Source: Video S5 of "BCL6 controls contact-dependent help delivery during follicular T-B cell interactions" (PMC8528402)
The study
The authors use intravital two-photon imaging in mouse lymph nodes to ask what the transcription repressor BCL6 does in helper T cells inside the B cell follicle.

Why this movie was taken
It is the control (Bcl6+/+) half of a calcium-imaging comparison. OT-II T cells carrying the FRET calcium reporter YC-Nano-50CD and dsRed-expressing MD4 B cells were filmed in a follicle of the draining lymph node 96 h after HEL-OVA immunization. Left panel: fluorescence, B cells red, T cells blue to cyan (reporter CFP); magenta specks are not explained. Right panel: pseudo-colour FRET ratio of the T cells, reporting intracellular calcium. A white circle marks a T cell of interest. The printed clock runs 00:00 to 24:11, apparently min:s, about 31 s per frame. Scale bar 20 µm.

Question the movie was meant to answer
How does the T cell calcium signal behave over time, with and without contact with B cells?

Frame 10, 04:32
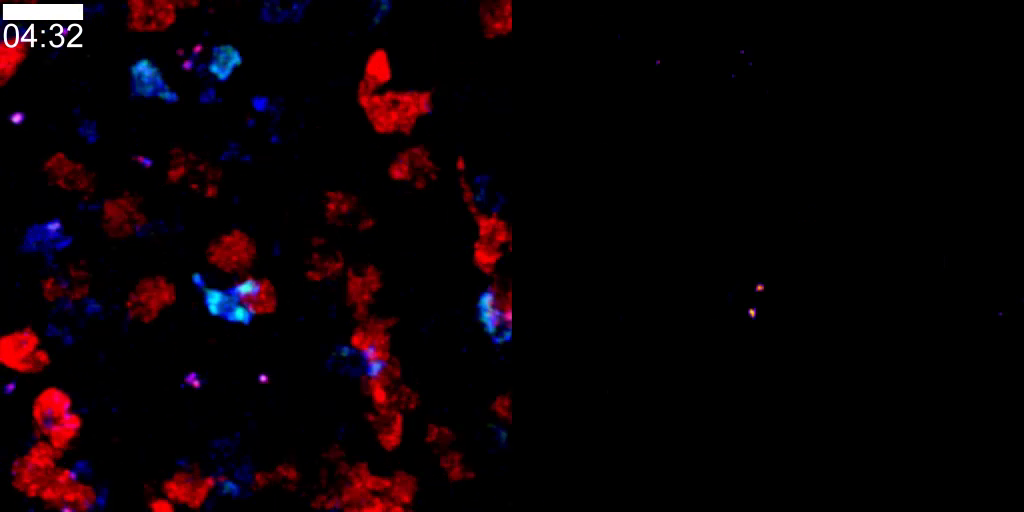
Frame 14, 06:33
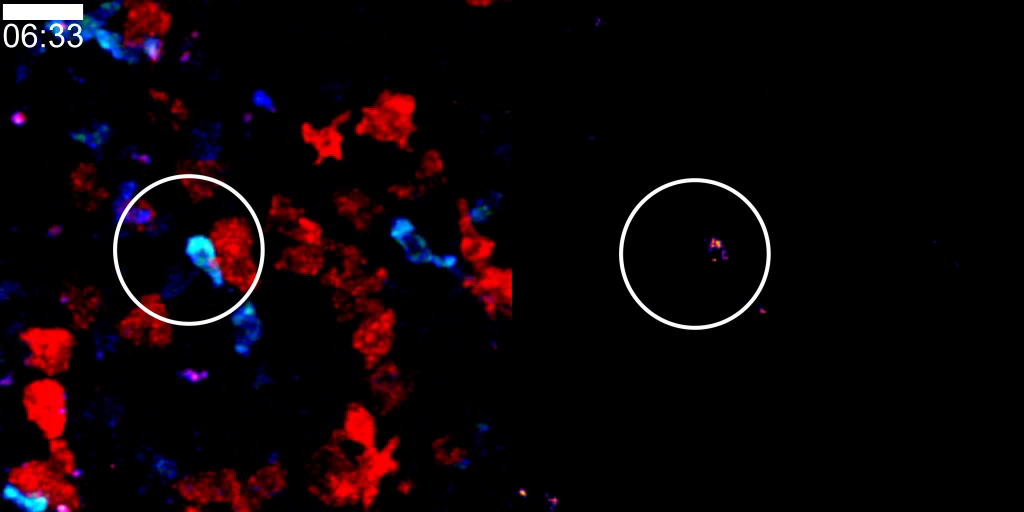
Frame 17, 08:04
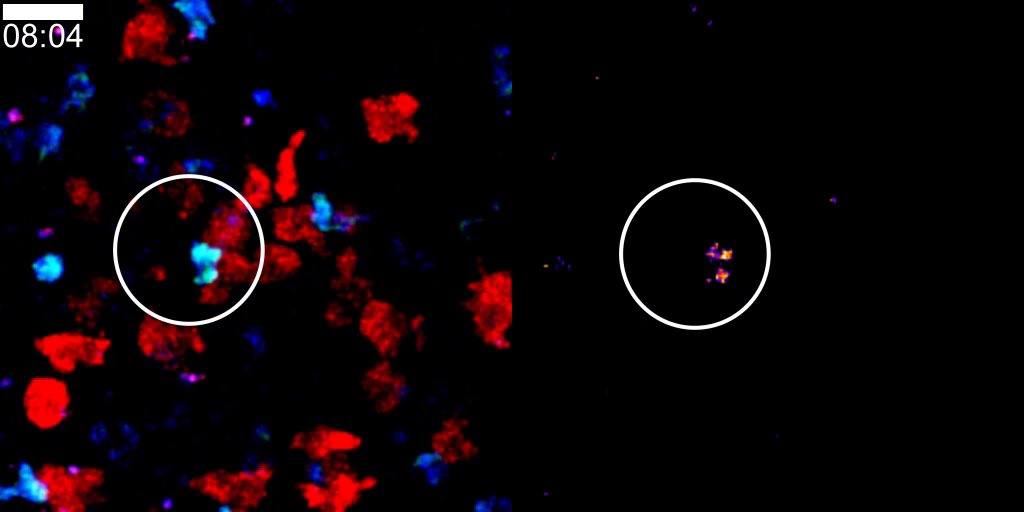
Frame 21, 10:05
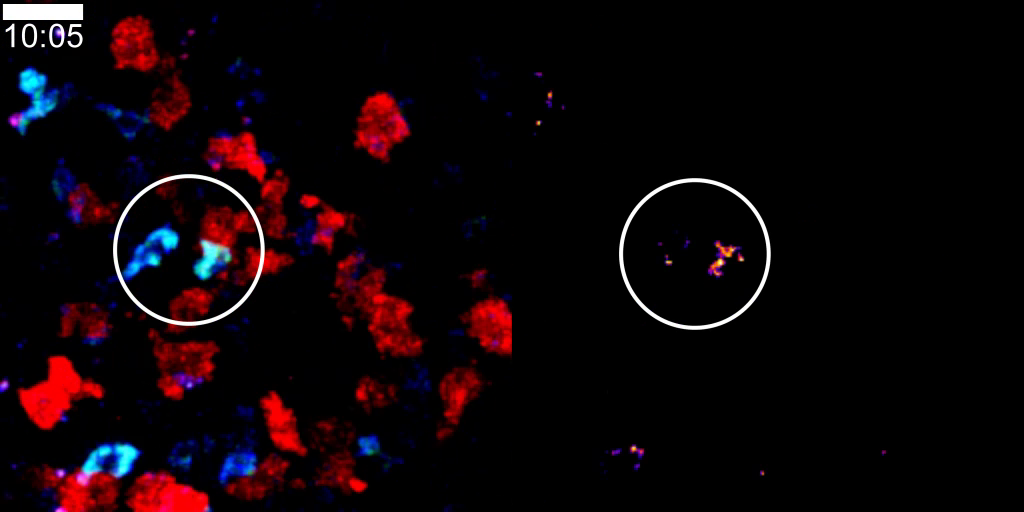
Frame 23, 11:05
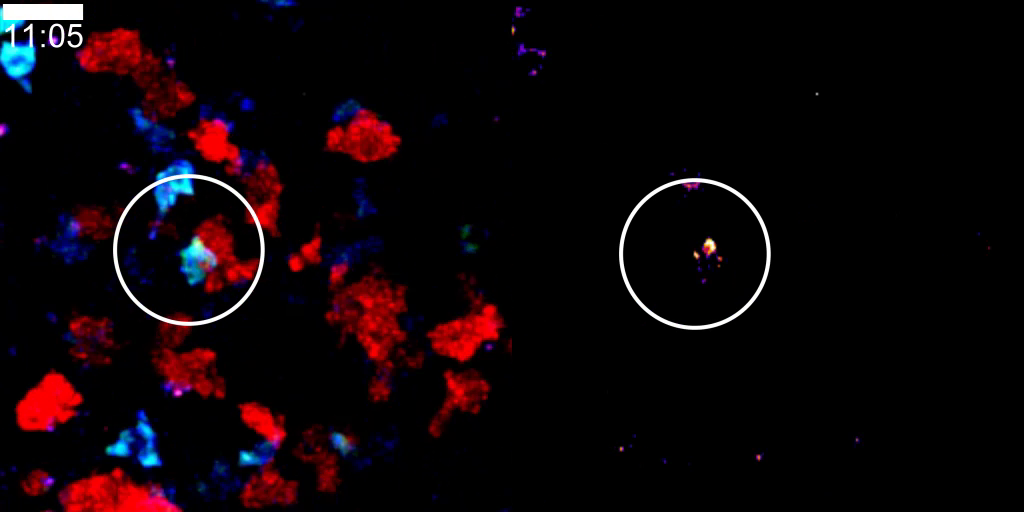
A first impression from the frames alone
Slowing and spreading come minutes before the whole-cell calcium rise, and calcium fades before release. Frames: the T cell meets the B cells by 04:32 and slows. Its ratio stays faint or intermittent until 07:34, then is clear at every time point to 14:37. The last fade starts by 16:38, and the cell has let go by 18:09-18:39. The fluorescence panel supports this: the whole cell body shifts from CFP-dominated to more FRET-acceptor emission from about 08:04, returns towards CFP at 15:07, shifts again at 16:08 and is CFP-like by 17:08. The sparse puncta in the ratio panel therefore probably under-display a cell-wide change. Known: raised calcium helps arrest T cells, which would put calcium first. Inference: adhesion may come first and let receptor signals accumulate, with calcium loss then permitting release after a delay. This is one cell, and the small early puncta could be a sufficient trigger.

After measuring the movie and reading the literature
Helper T cell touches first, stops with calcium
In the one cell that could be followed, a helper T cell touched and crawled over B cells for about three minutes with little calcium signal, stopped in the same half-minute that calcium rose throughout the cell, and let go about one to one and a half minutes after calcium had faded.

What cannot be tested comes first: this is one T cell in one movie, nothing was perturbed, and so cause is open.

A helper T cell in the follicle met a pair of antigen-specific B cells, stayed about 13 minutes and left. The first reader proposed that slowing and spreading came minutes before calcium and that calcium faded before release. I tracked the cell and measured the displayed FRET-to-CFP colour of its whole body.

The calcium rise is real and cell-wide. Green/blue goes from 0.52 to 0.81 between frames 15 and 16 (07:03 to 07:33), and 0 of 180 measurements of other T cells pass 0.70. The sparse puncta in the ratio panel under-display it.

The order needs correcting. Contact comes first: in frames 10-15 a quarter to half of the outline borders B cells while the ratio and early puncta stay within the range of other T cells. But the cell has not stopped. It slows from about 15 to about 8 µm/min and speeds up again to 12. The stop begins in the same 30 s interval as the calcium rise, at four mask thresholds. Which leads inside that interval cannot be told; a lag comparison does not favour motility leading.

At the end the ratio falls over frames 34-36 and the cell leaves between frames 36 and 37, about 1-1.5 minutes later. An earlier dip at 15:07 that recovered did not release it.

Several counts go against a general rule. Among other T cells here, 14 of 14 slow steps have no high ratio, and in the sister movie 148 of 166; speed and ratio are unrelated in both. Contact alone does not raise the ratio of the other cells. So low calcium does not prevent stopping, and the coincidence is a description of one cell. The sister movie's circled cell slows and wraps B cells with no clear ratio rise, which fits a contact stage without large calcium, though saturation and crowding limit it.

The best reading, about even odds, is a contact stage followed by calcium together with the stop. Serial testing of B cells before an effective contact is the main alternative. That adhesion lets signals accumulate, or that calcium loss permits release, is inference.

The paper shows this event in Figure 3A and says calcium rises during contact, but plots per-contact averages and gives no timing in what I read. The nearest known work stops T cells by imposed calcium and sees some move off when it falls. What is new is the timing of one natural encounter.

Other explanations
1. Calcium triggers the stop, about 55% for that step and compatible with the above. For: same interval; earlier ratio correlates with later speed more than the reverse (rho -0.63 at two frames versus -0.34), although one onset and one exit dominate this; imposed calcium stops T cells at once (PMC7051981); spontaneous calcium peaks precede velocity minima (PMC5747518). Against: order inside 30 s unresolved; other cells are slow without high ratio.
2. Strict adhesion-first, with the stop minutes before calcium: about 8%. For: contact and one slow step (4.1 µm/min) at frame 11. Against: speed returns to 8-12 µm/min in frames 12-15.
3. Serial B cells: earlier contacts were non-stimulating and calcium rose promptly on an effective one, about 30%. For: different B cells touched in frames 7-12. Against: from frame 12 it borders the same pair.
4. Stop and calcium coincide by chance, about 10%. For: slow steps without high ratio elsewhere. Against: 14 of 16 high-ratio steps slow, versus 4 of 17 low-ratio steps.
5. Early puncta as a sufficient trigger, about 5%: within background.
6. Artefact, under 5% for the main rise: red pixels excluded, green rises as blue falls slightly, other T cells show no shift. Less secure in frames 31-34, where neighbours intrude.

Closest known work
PMC7051981 (opened, passages; nearest): optogenetic calcium stops and rounds T cells at once; spreading starts when calcium ends; in vivo some cells move again when calcium normalises, many stay arrested. Same: stop with high calcium, exit after it falls. Differs: imposed calcium, no B cell, no pre-calcium contact.
PMC5747518 (opened, passages): calcium peaks precede velocity minima in lymph node T cells. Same: calcium-linked pausing. Differs: spontaneous signals.
PMC6099157 (opened, review passages): with antigen, T cells slow and enlarge contacts with germinal centre B cells, leading to raised calcium. Same order in outline; no single-cell timing in the passages read.
PMC8528402 (source, opened in passages): same event, no timing.
PMC5747524 (opened, passages): reporter description, not closer.
PMC5510181 (search abstract only): LFA-1 in adhesion and de-adhesion.
Liu 2015 and Shulman 2014 were not found in the searches and not read. Left as new: one natural T-B encounter timed at 30 s, with about three minutes of contact before the rise and a fade about a minute before exit.

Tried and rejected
Stop requires high calcium: rejected; 14 of 14 slow steps of other T cells and 148 of 166 in mmc7 lack high ratio (automatic linking, crowded, many edge and stationary objects). Contact as sufficient for a raised ratio: not supported; median green/blue 0.508 with over 25% bordered perimeter (n=36) and 0.508 with under 5% (n=95). Motility leading calcium by lag: not supported. Global gain change at frame 16: rejected, other T cells' median stays 0.45-0.51. Right-panel whole-image sum: dominated by the drawn circle. First tracking script failed, repeated in a check. Population alignment to calcium onset: not possible with one rise.

